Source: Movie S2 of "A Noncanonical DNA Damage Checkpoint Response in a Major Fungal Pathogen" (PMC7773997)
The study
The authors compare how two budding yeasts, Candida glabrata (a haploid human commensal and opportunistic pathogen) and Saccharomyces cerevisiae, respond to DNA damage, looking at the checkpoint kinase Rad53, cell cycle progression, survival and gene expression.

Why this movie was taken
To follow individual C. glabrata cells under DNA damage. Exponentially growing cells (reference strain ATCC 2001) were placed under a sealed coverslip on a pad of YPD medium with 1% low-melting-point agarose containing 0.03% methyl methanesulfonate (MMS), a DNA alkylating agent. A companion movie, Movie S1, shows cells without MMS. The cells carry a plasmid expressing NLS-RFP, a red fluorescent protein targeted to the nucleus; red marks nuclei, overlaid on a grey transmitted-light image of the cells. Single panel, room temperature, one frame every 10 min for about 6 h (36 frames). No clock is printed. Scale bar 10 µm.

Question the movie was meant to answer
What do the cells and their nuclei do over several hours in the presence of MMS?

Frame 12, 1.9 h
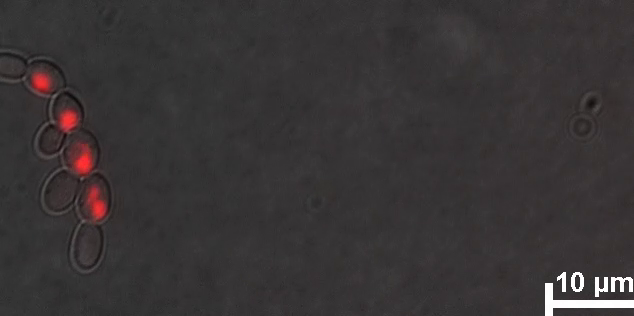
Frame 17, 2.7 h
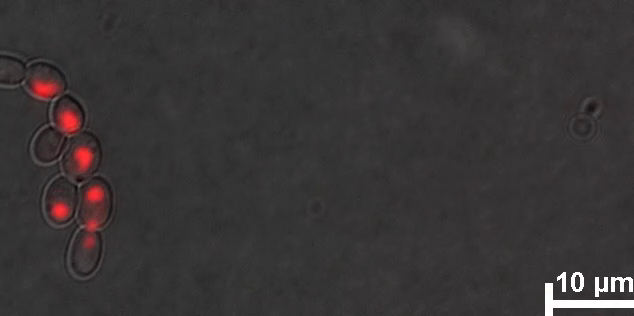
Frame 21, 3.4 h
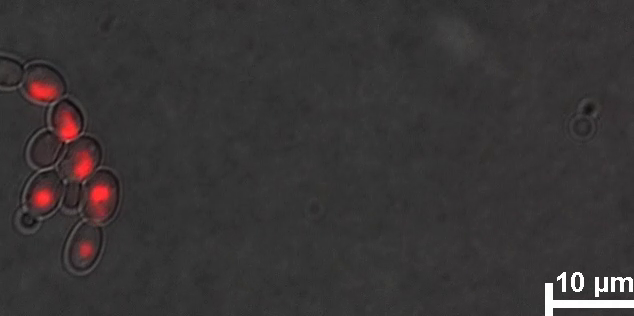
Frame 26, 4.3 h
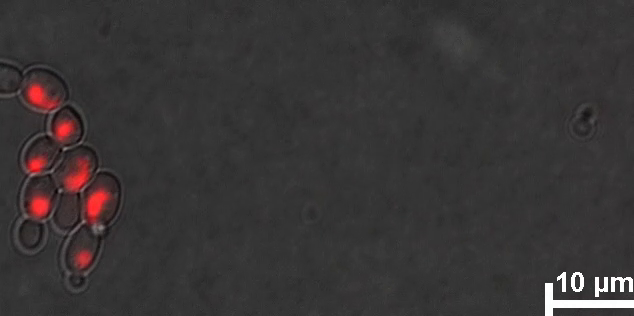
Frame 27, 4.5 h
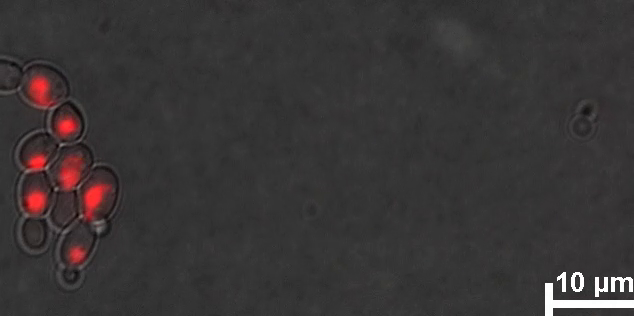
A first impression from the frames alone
A stretched nucleus appears to stall in the neck and draw back, leaving a very small daughter nucleus. Seen: from 2.6 to about 3.1 h NLS-RFP lies in the mother, at the neck and dimly in the bud. The neck mass then shrinks, the mother's nucleus enlarges, and the daughter keeps only about a fifth of the pair's signal. The oldest mother's nucleus crossed and separated in about 20 min with 43-46% of the signal in each smaller share. Inference: unreplicated or entangled chromosomes may have held the bridge until it failed or sprang back toward the mother, leaving most nuclear contents, perhaps extra chromosomes, in one cell. Unequal partition of nucleoplasm with equal DNA is also possible because NLS-RFP does not report chromatin.

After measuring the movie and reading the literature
Damaged yeast nucleus lingers at neck, divides unevenly
In one of four drug-treated yeast divisions the nucleus lingered across the bud neck for about half an hour and then split roughly 5 to 1, an uneven split the paper already marks with arrowheads, while a second division lingered as long but split almost normally.

What cannot be tested comes first: the movie has no DNA, spindle or envelope marker and no z-stack, so neither chromosome partition nor the cause of the delay can be shown.

The observation itself holds for one cell. At 2.4 h the end mother's nucleus lies wholly in the mother. At 2.6 h it enters the bud, and in the next three frames there are a main nucleus, a lobe on the mother's side of the neck and a small bud mass. The signal is joined across the neck at 46, 38, 42 and 30 grey levels in frames 16-19, then falls to 8. This link is weak: at a threshold of 45 it survives in frame 16 only. In the untreated movie 9 of 9 measured divisions exceed 30 in exactly one frame.

The split is lopsided in 1 of 4 MMS divisions. The daughter holds 0.15-0.18 of the pair's signal just after separation, rising to 0.23. The other three MMS divisions give 0.39-0.45 and eight untreated ones 0.34-0.52. Saturation in the mother would hide asymmetry, and the steady bud outline argues against defocus.

Drawing back is only partly supported. The lobe fades in place at y=224, while about two thirds of its lost share appears in the mother. No recoil is visible.

Two results go against a simple story. The middle mother's second division holds a dim prong through the neck for five frames, then splits 0.39. Lingering therefore occurs in 2 of 4 MMS divisions, but only one is uneven. And both products of a near-equal split also fail at frame 33, whereas the small-nucleus daughter survives. Neither delay nor unevenness predicts the outcome here.

The best reading is a slow, faulty nuclear division under MMS. Unfinished replication is plausible, because the culture is still partly in 1C or S phase at 2-3 h and checkpoint-deficient S. cerevisiae segregates DNA unequally in similar MMS. An early cut that leaves a nuclear fragment in the bud, with precedent in S. cerevisiae, is a strong rival, as is unequal nucleoplasm.

The source paper reports the core. Fig 4B marks this cell with arrowheads, and the text describes the unequal content, both cells budding and the mother bursting. What remains is timing, shares and the second lingering division: detail from one movie, not a new phenomenon.

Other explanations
1) Unequal nucleoplasm with roughly equal DNA (about 0.25). For: NLS-RFP is soluble and reports volume and import. Against: other MMS divisions give 0.39-0.45 and untreated 0.34-0.52; the gap lasts over 2 h, though the share does rise to 0.23.
2) Cytokinesis or envelope fission before segregation, leaving a nuclear fragment such as nucleolus in the bud (about 0.25, may overlap with the main reading). For: similar class 3 mitoses in S. cerevisiae. Untested: no nucleolar or septum marker. The daughter later buds, which neither supports nor excludes it.
3) Back-and-forth nuclear movement without anaphase (about 0.1). It fits the prong in the second lingering division. Against for the end cell: the bud mass pinches off and stays.
4) Slow mitosis generally under MMS, with the uneven split a separate chance event (about 0.3, compatible with the others). For: 2 of 4 MMS divisions linger and only one is uneven.
5) Defocus or display artefact (about 0.05). Against: compact dim mass, steady outline, same direction at thresholds 15, 45 and 60.
6) Plasmid loss (about 0.03). Against: the asymmetry is there at separation and the daughter's signal then triples (12,226 to 38,096, frames 20-36).

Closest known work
Nearest: PMC7773997 (opened, source). Same cell, same uneven split, same fates. Left as new: the frame-by-frame delay, the shares, and that a second MMS division lingers yet splits near-equally.
PMC13726689 (opened): S. cerevisiae with short telomeres; nucleus held long at the neck, most genome in one cell, spindle collapse, reversed divisions, death. Differs in species, damage and markers (histone, spindle), and occurs after checkpoint arrest.
PMC4558037 (opened): S. cerevisiae rad53 swe1 pds1 in 0.033% MMS, unequal DNA segregation; mutant, fixed cells.
PMC1976610 (opened): review; yeast can enter anaphase with unfinished rDNA replication.
PMC8092291 (opened): commentary on the source paper; the passages returned add no nuclear division data.
PMC12577367 (not opened, abstract opening only): abscission delay with chromatin bridges.

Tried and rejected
Defocus, clipping, repeated frames and threshold choice as sources of the asymmetry. Plasmid loss. Visible recoil: rejected, the lobe peak stays at y=224. Raw growth of the mother's signal as proof of return: rejected, the whole cluster brightens about 24% over frames 17-21. Lingering as the cause of unevenness: not supported, a second lingering division split 0.39. Uneven split as the cause of death: not supported as specific, products of a near-equal split also died. My earlier wording that the bridge lasted 'one frame, occasionally two' in about twelve controls was replaced by a measured 9 of 9 in one frame. My first bridge measure for the frame-35 division used a poor seed and missed the prong; a check corrects it. The 0.47 quoted earlier for MMS came from a later frame of the same division (0.44 at frame 25).

